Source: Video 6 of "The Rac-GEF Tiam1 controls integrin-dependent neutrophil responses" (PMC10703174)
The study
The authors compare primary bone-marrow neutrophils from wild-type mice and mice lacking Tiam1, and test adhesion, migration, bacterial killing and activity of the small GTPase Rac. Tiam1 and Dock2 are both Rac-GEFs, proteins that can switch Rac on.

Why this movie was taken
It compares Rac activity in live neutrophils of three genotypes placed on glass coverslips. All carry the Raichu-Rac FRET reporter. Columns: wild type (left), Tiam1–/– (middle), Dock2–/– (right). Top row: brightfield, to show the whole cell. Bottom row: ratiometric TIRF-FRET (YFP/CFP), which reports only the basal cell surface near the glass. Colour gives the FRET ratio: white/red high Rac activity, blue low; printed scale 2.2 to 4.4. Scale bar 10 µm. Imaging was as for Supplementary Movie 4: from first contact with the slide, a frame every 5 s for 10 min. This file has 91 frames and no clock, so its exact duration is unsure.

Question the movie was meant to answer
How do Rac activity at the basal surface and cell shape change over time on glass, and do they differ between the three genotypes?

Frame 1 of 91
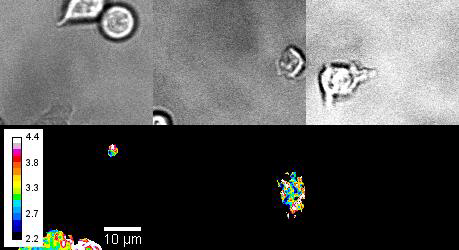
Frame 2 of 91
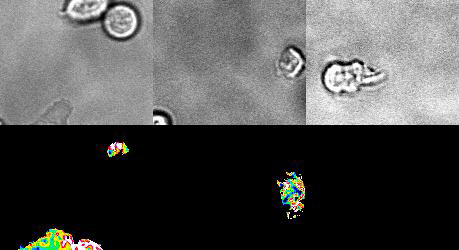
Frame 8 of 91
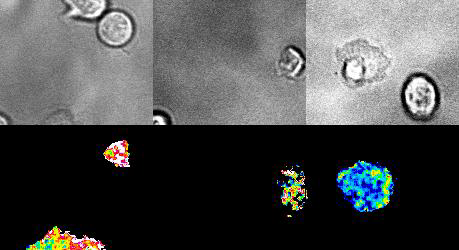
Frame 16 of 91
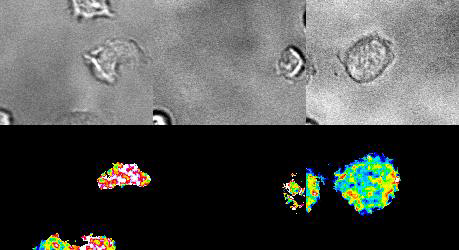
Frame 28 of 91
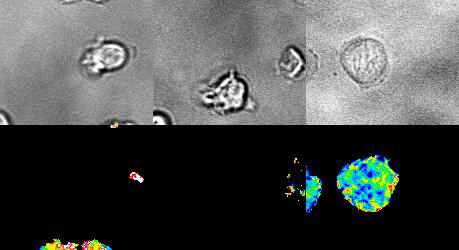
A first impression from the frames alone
In all three genotypes, the newest contact contains low-Rac membrane that later rises, and Dock2 loss may mainly slow and cap this rise. Seen: the wild-type touchdown patch has a low end that fades step by step (very low in frames 1-3, milder in 6, nearly gone by 8) while the rest is already very high. The first small Tiam1–/– patch is low in its middle at frame 34, and the contact is mostly very high by frame 37. The Dock2–/– contact starts almost wholly low at frame 6 and is intermediate by 11-16. Inference: adhesion may switch basal Rac on with a delay. Dock2 would make the switch fast and high, and another GEF would give a slower, lower version. This reads the Dock2 defect as kinetics plus ceiling rather than simply less Rac. The notes report another Dock2–/– landing that starts high, which argues against a general rule. Weak signal in tiny patches can also distort ratios.

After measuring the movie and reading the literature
No general low-to-high Rac switch at touchdown
Low-Rac spots do appear when some white blood cells first touch glass, but the first-touched membrane clearly rose in only 2 of 6 measurable landings, one normal and one lacking Dock2, so the movies do not support a delayed Rac switch shared by all genotypes and slowed by loss of Dock2.

The tests this claim most needs, raw YFP and CFP intensities and a Rac-binding-dead reporter, cannot be run from a colour movie. What could be tested, following the same first-touched pixels through every landing, did not support the rule.

When a neutrophil lands, does its contact begin with little active Rac and switch on later, with Dock2 making the switch fast? The spots that suggested this are there: a 15-pixel wild-type spot climbs from 2.74 at frame 3 to 3.79 at frame 10, a Tiam1-/- spot climbs within three frames, and one Dock2-/- contact starts low as a whole, 2.49, and levels off near 3.1.

Six landings of five cells can be followed in movies 4-6. The first-touched pixels rise clearly in two: wild type in Video_4 (+0.46) and Dock2-/- in movie 6 (+0.22, barely clear of zero). They are flat within error in the other four, including the only Tiam1-/- landing. The two Dock2-/- landings oppose each other: in Video_5 the contact begins at 3.57 and sinks to 2.81. A further Dock2-/- cell enters from the crop edge and is not counted.

Several results go against dismissing everything. The whole-contact average rises at first in five of six landings, though mainly by adding brighter area in most. Wild-type contacts shrinking to 28 pixels stay high, so fading signal alone does not make a contact look low, and the Video_4 jump exceeds noise. A lag of one or two frames in some landings remains possible.

Other results point to noisy ratios. In settled Dock2-/- and Tiam1-/- contacts, pixels about to disappear are as low as those just gained, and low Tiam1-/- pixels rebound whenever they are picked. Such errors are known where signal is weak (PMC8418531). That these pixels are dim is my inference. The slow Dock2-/- rise is not a movie-wide drift, as other cells stay flat, but it is one of two Dock2-/- landings and its cause is untested.

What holds is the lower settled Rac level in both Dock2-/- landings. The source paper states it, and PMC10293741, from the same laboratory, reports it from first contact over 10 min on glass. I could not view that paper's curves. The claim of a shared switch, slowed and capped by Dock2 loss, should be dropped; many aligned landings at 1 s with raw channels would decide whether a short lag is real.

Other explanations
(1) Brief real lag (one or two 5 s frames) at first contact in some or most landings: about 30%. For: Video_4 +0.46; whole-contact mean rises in 5 of 6. Against: first-touched pixels flat within error in 4 of 6; too coarse in time.
(2) Real slow rise in the one main Dock2-/- cell: about 55% for that cell. For: fixed first pixels rise 2.49 to 3.14; reference cells flat. Against: signal strength while settling untested; interval for the early rise nearly touches zero; the other Dock2-/- landing does the reverse. Compatible with the main reading.
(3) The first reader's rule, a switch in all genotypes with Dock2 setting speed and ceiling: about 5%. The ceiling (lower settled level) holds in 2 of 2 Dock2-/- landings and is published; the speed part holds in 1 of 2.
(4) Wild-type low spot as a lasting membrane structure: about 20%, n = 1. Against: 57-71% of similar-size spots in mature cells leave the low range by three frames, so the rest last too.
(5) Drift of lamp or colour scale: below 5%.

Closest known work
PMC10293741 (opened; its plots could not be viewed): same mice and laboratory; basal Rac from first contact at 1 s on ICAM1 and pRGD (40-46 Dock2-/- cells per surface) and at 5 s for 10 min on glass; Rac reduced in Dock2-/- throughout. Same: lower Dock2-/- level. Left as new: only the direction in the first minute of single landings, which is inconsistent here (1 of 2 Dock2-/- rises). PMC8418531 (opened): ratio artefacts where signal is weak at cell edges; same kind of error, different sensors and cells. PMC4766498 (not opened): Rho GTPase timing at fibroblast edges. The Rac-FRET mouse paper (ref 44) was not found by search.

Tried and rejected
Pixel age at matched edge distance and gained against lost pixels: lost pixels equally low in settled mutants. Regression null: covers the Tiam1-/- spot, not fully the wild-type one. Shrinking-contact control: came out AGAINST a simple weak-signal account in wild type. Fixed first-contact pixels for all landings: 2 of 6 rise. My earlier use of the panel-edge Dock2-/- cell as a landing was dropped, since it enters from the crop edge; the re-landing is a just-detached cell and not an independent first contact. Duplicates and drift: none found. Could not be run: raw-channel intensity mask, dead reporter, integrin block, 1 s sampling.

